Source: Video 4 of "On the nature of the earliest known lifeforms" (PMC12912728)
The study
The authors turn a Gram-positive bacterium, Exiguobacterium strain-Molly, into protoplasts without a cell wall (called EM-P), grow them in salty medium (half-strength tryptic soy broth with 7% Dead Sea Salt, 30 °C), follow their life cycle by microscopy, and compare their shapes with published images of Archaean microfossils.

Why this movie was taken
It is one of a set (Videos 2-4) on EM-P cells with intracellular vesicles, part of the description of how these cells reproduce. Live cells, single panel, greyscale; no stain is mentioned and the image looks like phase contrast, which the authors used for routine imaging. No structure is labelled in the frames. The culture age, frame interval and total duration are not given, and no clock is printed; many frames in the file are repeats. The caption gives the scale bar as "5mm", almost certainly meaning 5 µm.

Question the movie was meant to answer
What do the EM-P cells and their contents look like, and what, if anything, moves or changes in them during the recording?

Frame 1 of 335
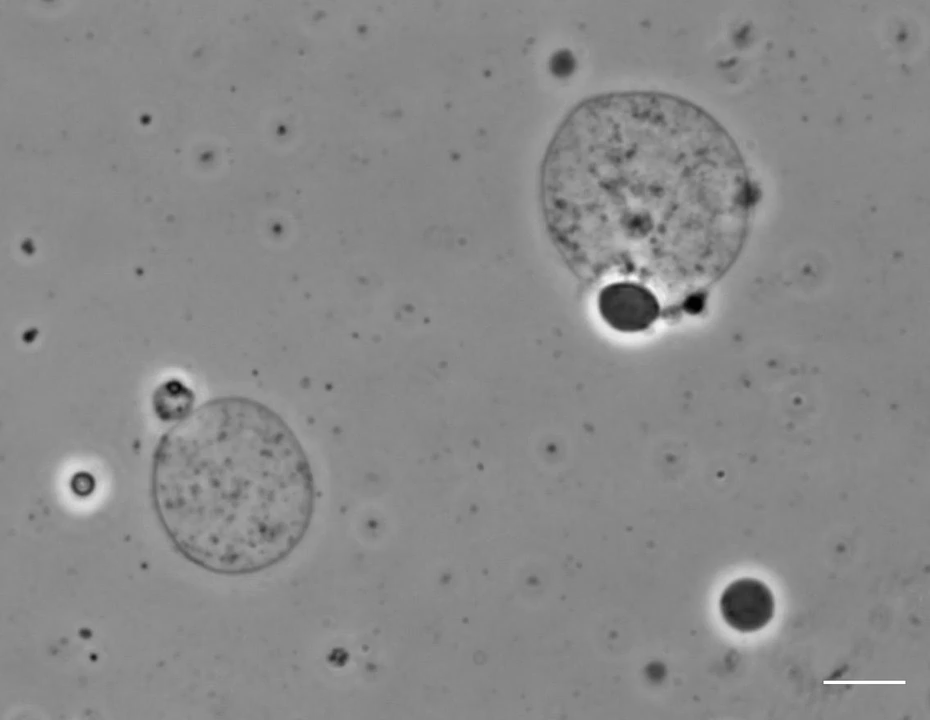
These are protoplasts of a Gram-positive bacterium: without a peptidoglycan wall, only a lipid membrane bounds the cytoplasm, salty medium limits osmotic swelling, and surface tension, membrane area and internal pressure set shape. In other wall-less bacteria, such as Listeria L-forms, internal vesicles can act as the reproductive units (PMC3368840). In EM-P itself, the same group reports that hollow vesicles form by inward folding of membrane, that tiny daughter cells or strings of them bud from the vesicle wall, and that the parent's cytoplasm is used up meanwhile (PMC10963365).

The population is in very different states. The round cell lying alone, about 3 µm across, is uniformly phase-dark, so its cytoplasm is still dense. Two bodies of roughly 10 and 12 µm instead have a thin, smooth boundary around an interior nearly as pale as the medium, so they are dilute, swollen compartments rather than cells packed with cytoplasm. Both hold many submicron dark particles. From that earlier work, daughter cells are the leading guess, but membrane vesicles or cytoplasmic remnants would look the same in one still frame.

The larger compartment meets a dense oval body at its edge, with a smaller dark body joined by a short strand. Probably the dense body is what remains of the parent's cytoplasm and the pale sphere its inflated vesicle; companion movies of this set show pale, particle-bearing vesicles with much more dense cytoplasm still around or beside them. A separate adhering cell is possible. The smaller compartment touches a partly emptied cell with clumped contents.

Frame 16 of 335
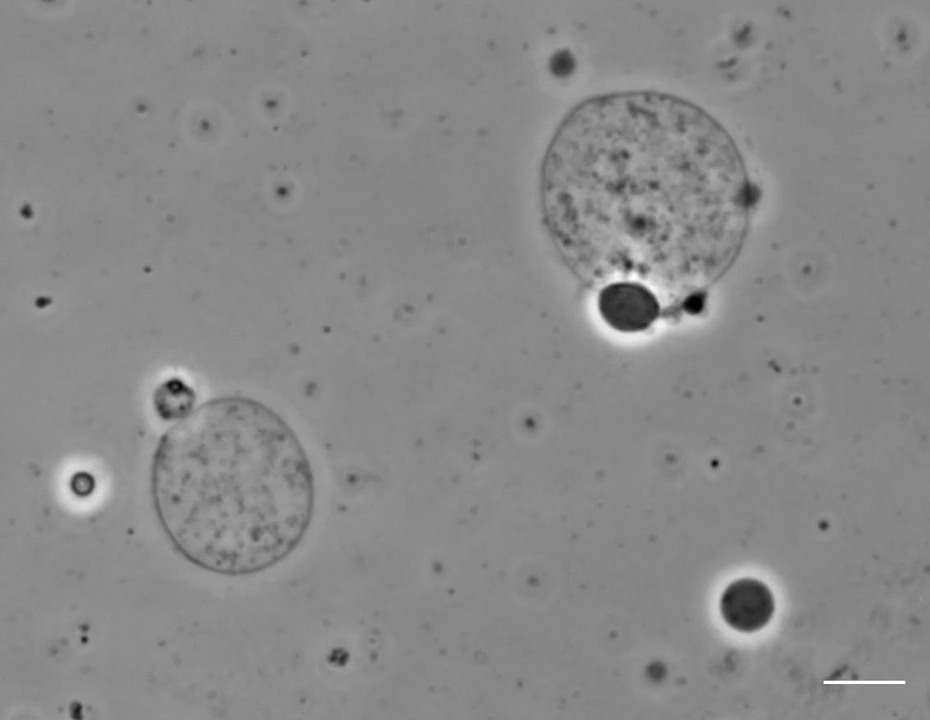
The contents of both swollen compartments are mobile, but not equally. In the smaller one, nearly every submicron particle has changed place with no shared direction, while the enclosing membrane keeps its outline. This fits Brownian motion in a dilute liquid, rather than particles embedded in dense cytoplasm, and needs no propulsion or metabolism. It does not reveal whether the particles are daughter cells, vesicles or remnants.

In the larger compartment the arrangement changes less: part of the granule pattern is still recognisable, and the bigger central body and the granules beside the dense oval body hold position. Those are probably attached to membrane or to each other, or too large to diffuse far, so only some of this sac's contents are free.

Many free particles outside shift the same way, some by about 2 µm, showing a gentle flow in the medium. The particles inside do not share this drift, consistent with an intact membrane separating lumen from medium. The large bodies stay put, probably resting on or adhering to the glass. The dense oval body and its strand do not change, so no budding or release is visible.

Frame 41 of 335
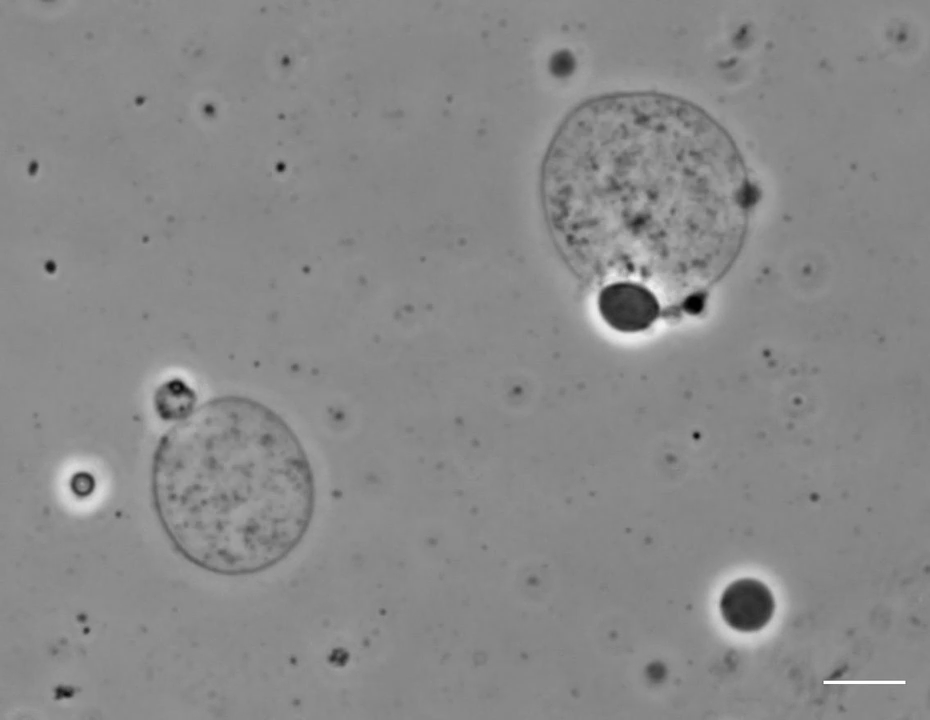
Neither swollen compartment grows, shrinks, divides or releases anything here, while the particles inside keep shuffling without net transport. In the larger one, a cluster near the membrane opposite the rim-attached dark body loosens into scattered granules, so those particles were probably only transiently crowded together. The central body and the granules beside the dense oval body still barely move, which strengthens the case that they are tethered or caught on membrane.

Outside, many free particles drift together by about 1–3 µm, unevenly as expected if they lie at different heights in a slow flow; others stay put, probably stuck to the glass. One free body beside the smaller compartment goes from elongated to round as it drifts, most simply a short doublet tumbling end-on rather than a cell changing shape.

The partly emptied cell touching the smaller compartment keeps its dark clump on the side away from the contact, with no visible transfer of contents between them.

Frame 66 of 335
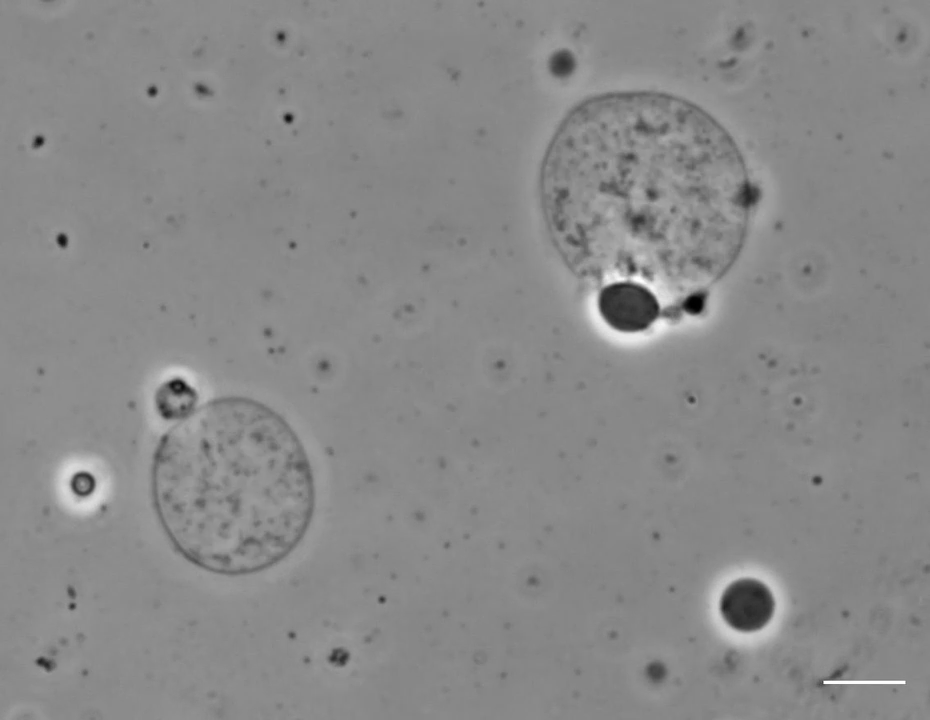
The swollen compartments remain stable, closed sacs: their membranes keep the same outline while the particles inside form and lose small groups. In the smaller one, a curved group near the lower membrane appears and disperses again, as expected for random encounters in a fluid lumen rather than growth of a structure. In the larger one, the central body and the granules beside the dense oval body again hold position. Dark granules also remain along the membrane opposite the rim-attached body, so the earlier reading that this group was only transient crowding is less secure; some may be weakly bound there.

Outside, free bodies drift about 1–3 µm. An elongated one turns as it travels, consistent with passive tumbling. Below the small bright-haloed body, two dark bodies travel as a loose pair whose spacing varies around 1 µm. They were 1.5 µm apart at the start and have since overlapped, so they are two separate bodies in the same stream rather than one dividing cell. An irregular clump behind them moves as a unit, so its members are probably stuck together. The dense round cell, the oval body and its strand show no budding or release.

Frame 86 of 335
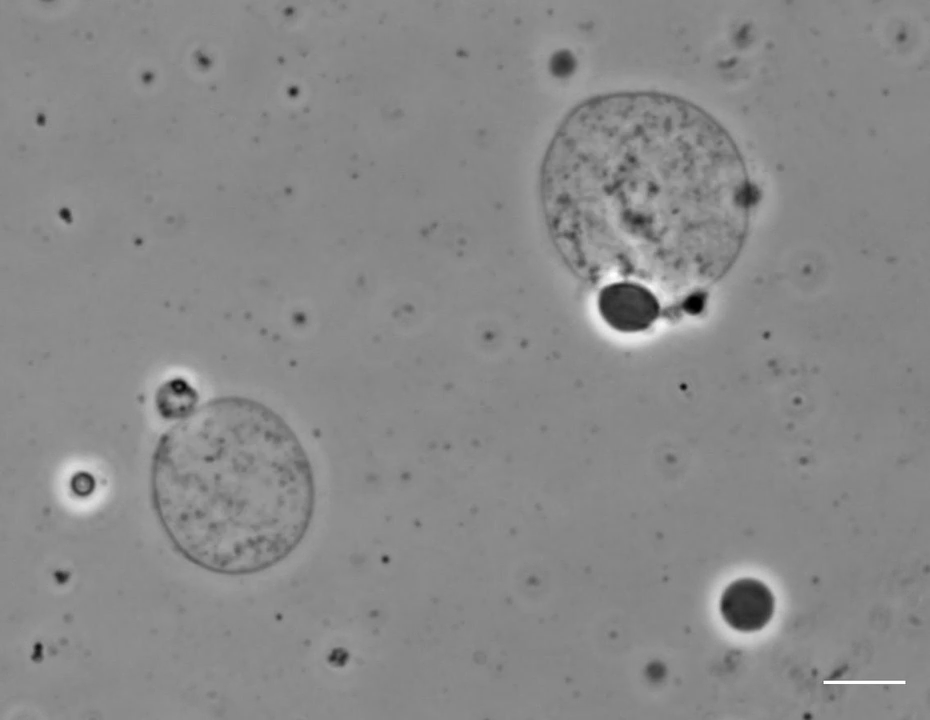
The larger compartment is still a closed, fluid-filled sac, but its particles are now unevenly spread. A nearly particle-free lane lies between the central body and the granules along the membrane, while more particles crowd around the central body. That is probably a chance gap, or a difference between bound and free particles, since no septum or new membrane outlines it. The granules along that membrane persist, supporting weak attachment there. Those beside the dense oval body partly rearrange, so not all of them are firmly tethered. In the smaller compartment, particles again form and lose short groups inside an unchanged outline.

The partly emptied cell behaves quite differently from the sac it touches: its dark body and small granules keep the same arrangement and shift only together, by a small fraction of a micrometre, as the whole cell rocks. Its contents are therefore held, by gelled cytoplasm or by the membrane, rather than loose in fluid.

Outside, most free bodies drift about 1.5 µm, but one moves over 3 µm and fades as it leaves focus, as expected where flow varies with height. The loose pair below the small bright-haloed body closes up into one compact outline while drifting. Clumps turn as they travel, passively. No budding, fusion or release is visible.

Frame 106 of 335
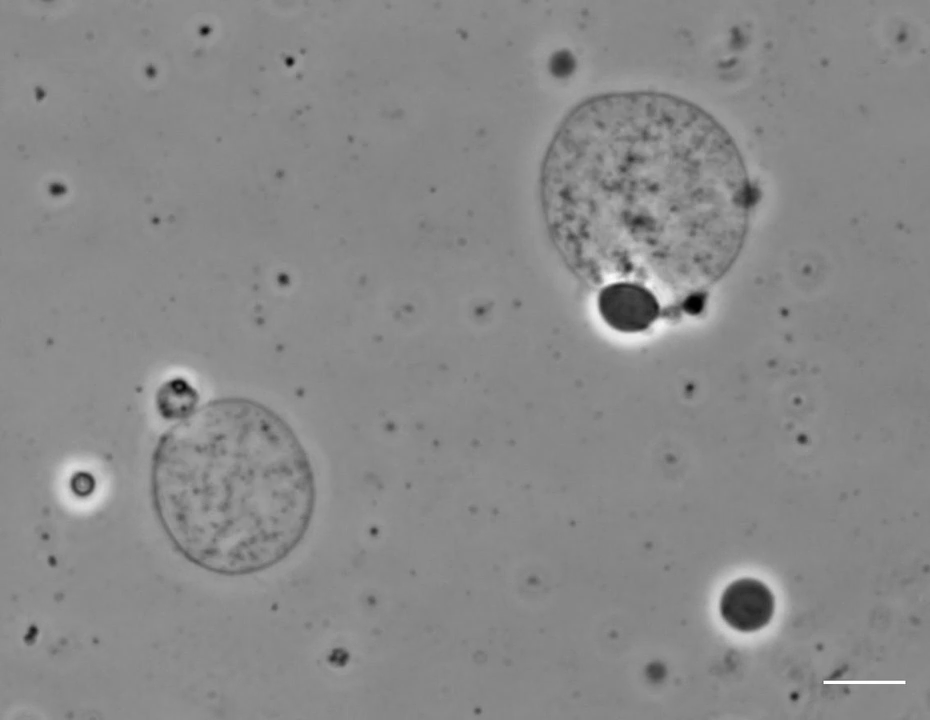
The loose pair outside the compartments parts again. Below the small bright-haloed body, the compact outline first looks like an elongated doublet, then becomes two dark bodies about 1.5 µm apart, still drifting the same way. They were two bodies before they overlapped, so this is not division: they drift in the same stream, met or overlapped at slightly different heights, and separated again without a connecting strand. The neighbouring irregular clump remains joined as it drifts.

Both swollen compartments keep their outlines while their particles reshuffle. In the smaller one, a darker granule group near the upper membrane, away from the attached cell, appears, spreads and compacts again, consistent with transient encounters. In the larger one, the lane partly fills but stays sparse near the dense oval body, so chance alone explains it less well, although that body's halo may hide particles there. The dense cells and the strand do not visibly change.

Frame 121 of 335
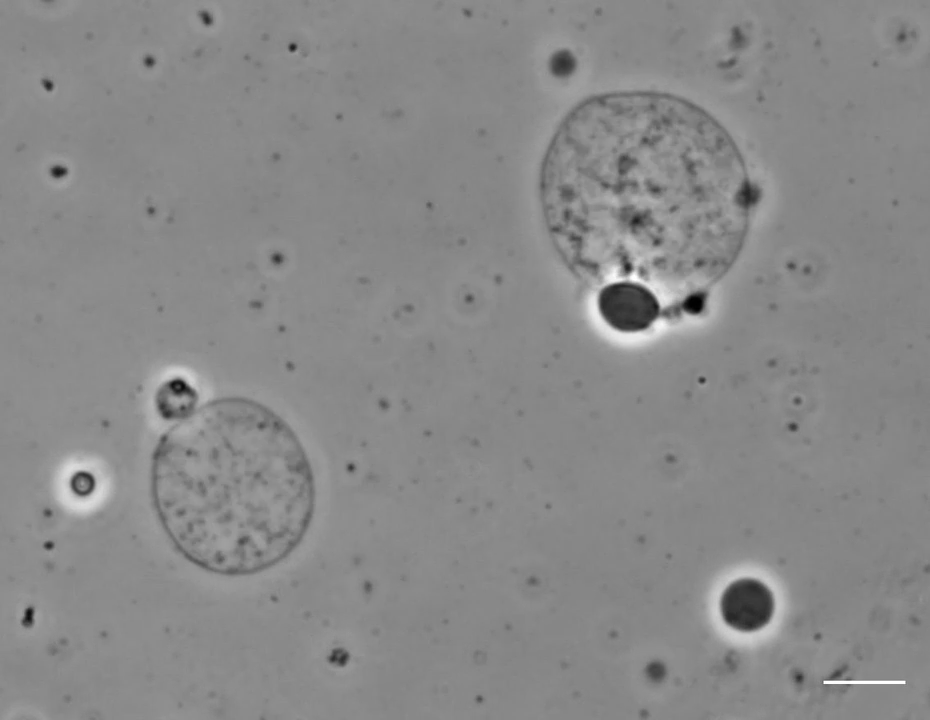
The larger compartment still holds a mobile lumen, but its particles do not seem entirely independent. A group between the central body and the far membrane, and the granules along the membrane opposite the rim-attached dark body, stay recognisable while their members shift and pale gaps open around them. Probably some particles adhere weakly to each other or to membrane, though vertical motion through the focal plane could also make groups look sharper. One granule beside the dense oval body keeps its place as its neighbours rearrange, so that one is probably tethered. The smaller compartment's particles reshuffle more evenly, and its group near the upper membrane disperses again.

The two bodies of the loose pair drift further apart, to about 2 µm, with no visible strand, while the neighbouring irregular clump stays together. This fits passive separation in uneven flow. Below the larger compartment, a free body becomes a smaller, compact spot, more likely by tumbling end-on or changing depth than by shrinking. Both compartments keep their outlines, with no budding or release.

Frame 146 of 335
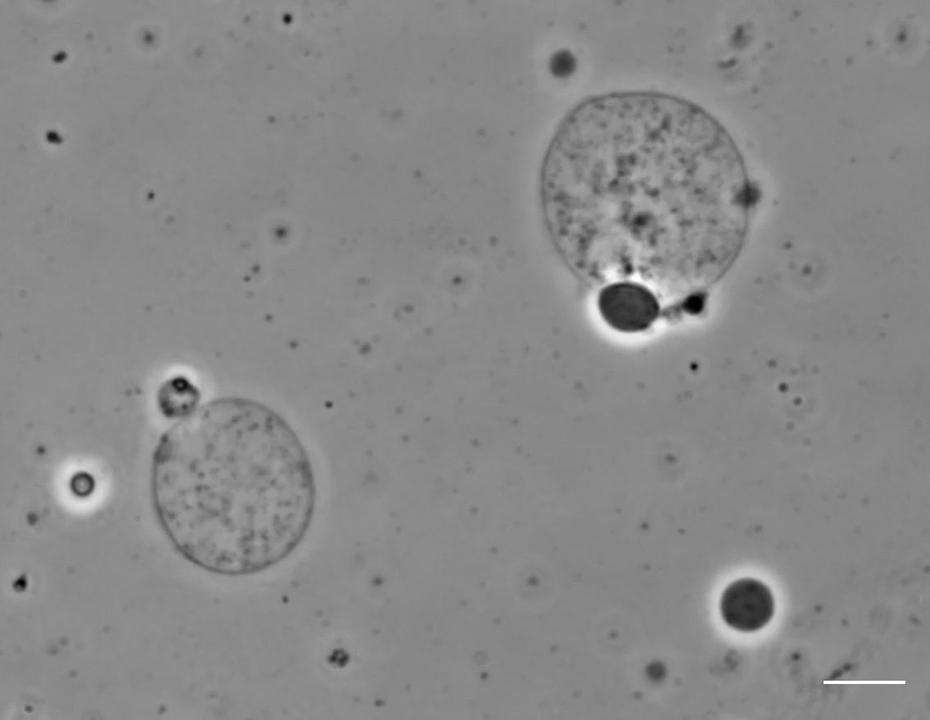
The smaller compartment remains an intact sac with a freely mixing lumen: the granules gathered near its lower membrane spread out, others become more evident toward the middle, and its outline holds. One dark granule stays on the membrane just below the contact with the partly emptied cell while others pass by, so it is probably attached to the membrane. That does not show a channel between the two.

In the larger compartment, particles are now more evenly spread, leaving mainly a pale patch beside the dense oval body. The earlier lane therefore looks largely transient. The central body shifts by less than 0.5 µm, so if tethered it has some slack.

Outside, the two bodies of the loose pair are now about 4 µm apart because one drifts faster, confirming that nothing holds them together. The neighbouring irregular clump turns compact while travelling about 2 µm, as tumbling would produce. The dense cells and strand are unchanged, and neither budding nor release is visible.

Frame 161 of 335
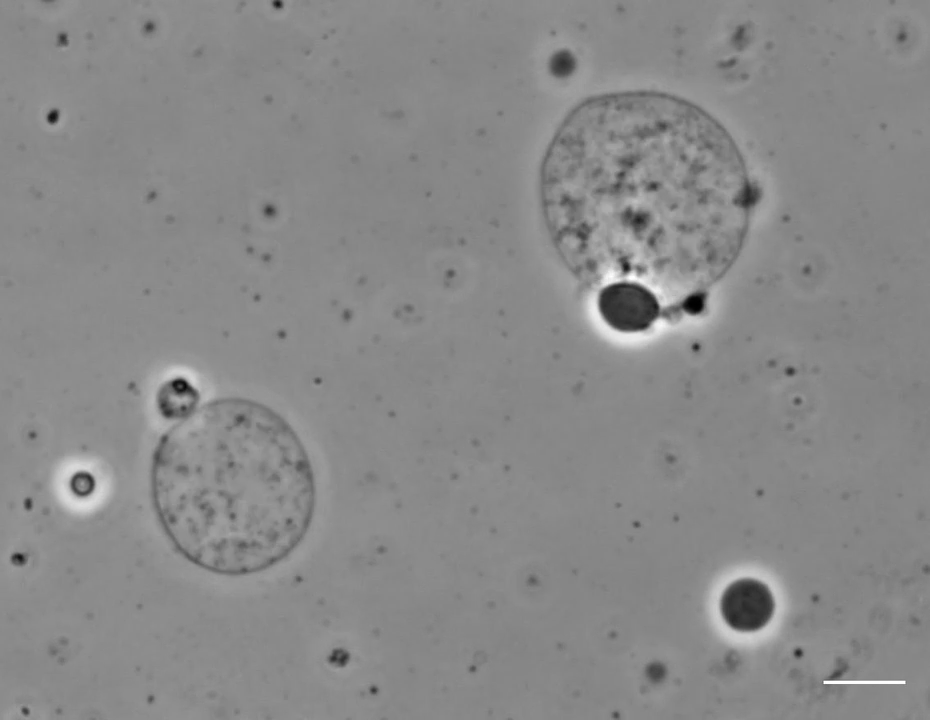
Both swollen compartments remain intact sacs, and nothing suggests growth or division, but only the smaller one mixes freely. There, particles gather into a loose curved group in the lower half, with a pale gap between them and a band along the lower membrane. This arrangement is new and no membrane outlines it, so it is probably another chance grouping. The granule below the contact with the partly emptied cell stays on the membrane, and a second dark spot persists on the opposite side, so a few particles probably adhere while most diffuse.

In the larger compartment, much of the granule pattern survives from the previous interval, so its particles are partly held or clustered. The central body looks more lobed while barely moving. It may be a loose cluster whose members shift or rotate, rather than one solid cell. The pale patch beside the dense oval body persists.

Outside, free bodies drift about 1–1.5 µm past others that stay fixed. The two bodies of the former loose pair keep their roughly 4 µm spacing, so they now move at similar speeds. No budding, fusion or release is visible.

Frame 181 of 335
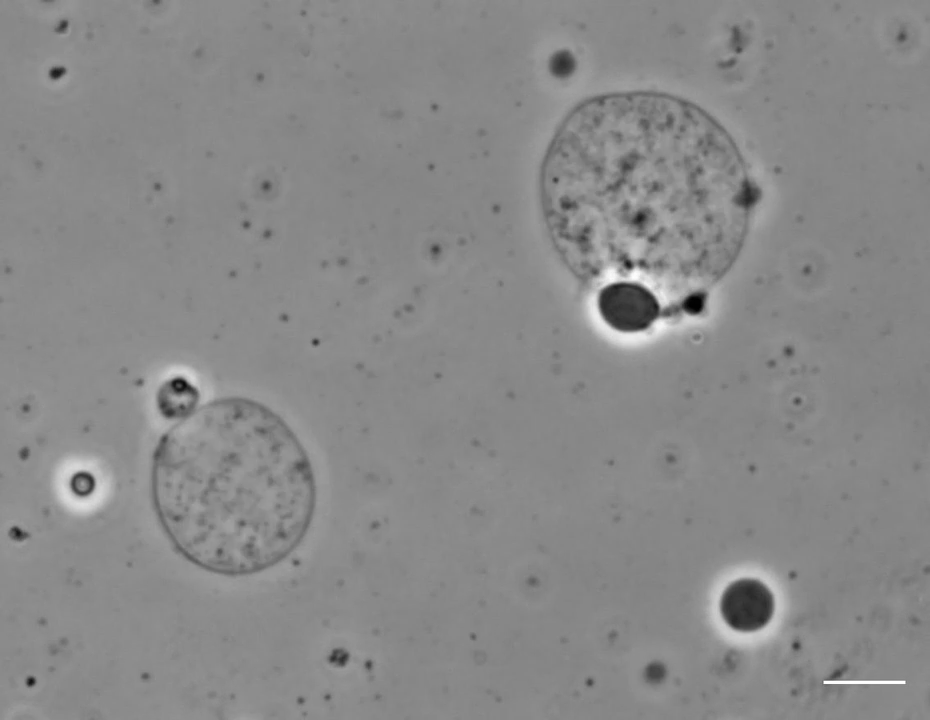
The particles in the smaller compartment mix freely again: the curved group in its lower half and the pale gap below it have dispersed into a nearly even scatter, confirming chance grouping rather than a forming structure. The two membrane spots persist, one below the contact with the partly emptied cell and one opposite, so those particles probably remain bound.

In the larger compartment, a compact dark granule becomes distinct near the membrane opposite the rim-attached body. It most simply drifted there or came into focus, since one granule appearing does not show production. The central body keeps its place and looks more compact again, consistent with a loose, reorienting cluster. The strand beside the dense oval body looks thinner and straighter, perhaps by flexing or a focus change, without releasing its dark end.

A small particle beside the smaller compartment's lower membrane was already outside before, so it is not a released daughter. Other free bodies drift about 1.5–3 µm at unequal speeds. Neither compartment visibly grows or divides.

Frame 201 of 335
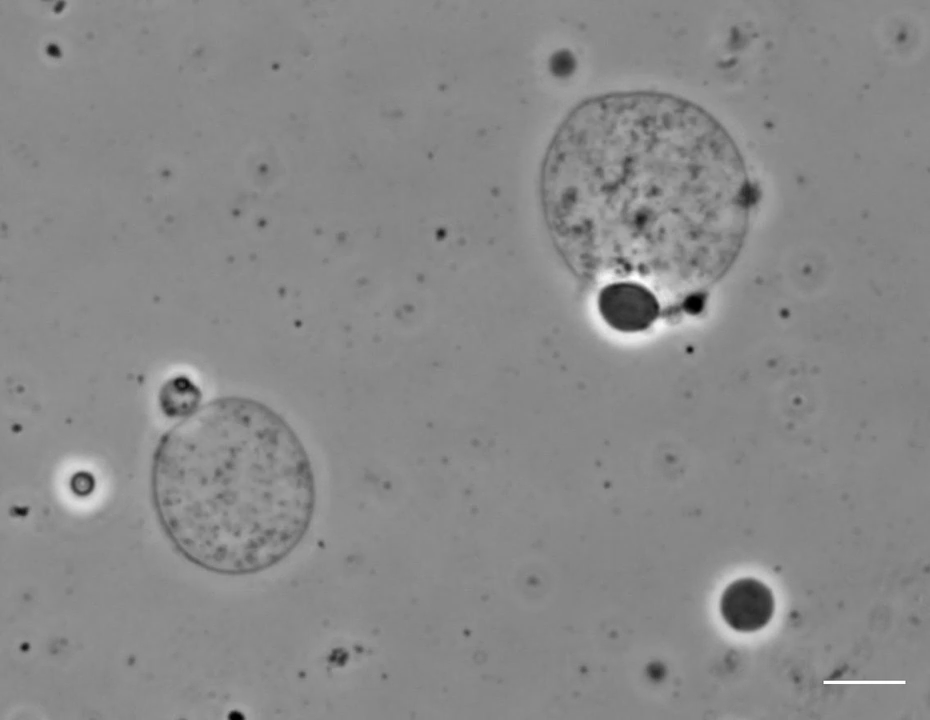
Both swollen compartments remain closed sacs with mobile contents, without visible growth or division. In the smaller one the particles reshuffle again, and the dark spot opposite the partly emptied cell fades while the one below the contact persists. That weakens the case that both are bound: the fading particle may have detached or simply left focus.

In the larger compartment, the compact granule that had appeared near the membrane is no longer visible, so it was probably passing through the focal plane rather than forming there. The central body stays put while granules beside the dense oval body rearrange slightly.

Below the strand's dark end, a faint pale spot sharpens into a dark particle, displaced by about 1 µm against the general drift. It was not shed by the strand: since the first frame the same particle has climbed more than 8 µm through the medium toward this spot, alternately dark and pale as it changes depth. The small particle beside the smaller compartment moves about 2 µm along and away from it, confirming that it is free. Other bodies drift about 1–2 µm. A dense body just under 1 µm long also drifts into view below the smaller compartment; it arrives from outside the field.

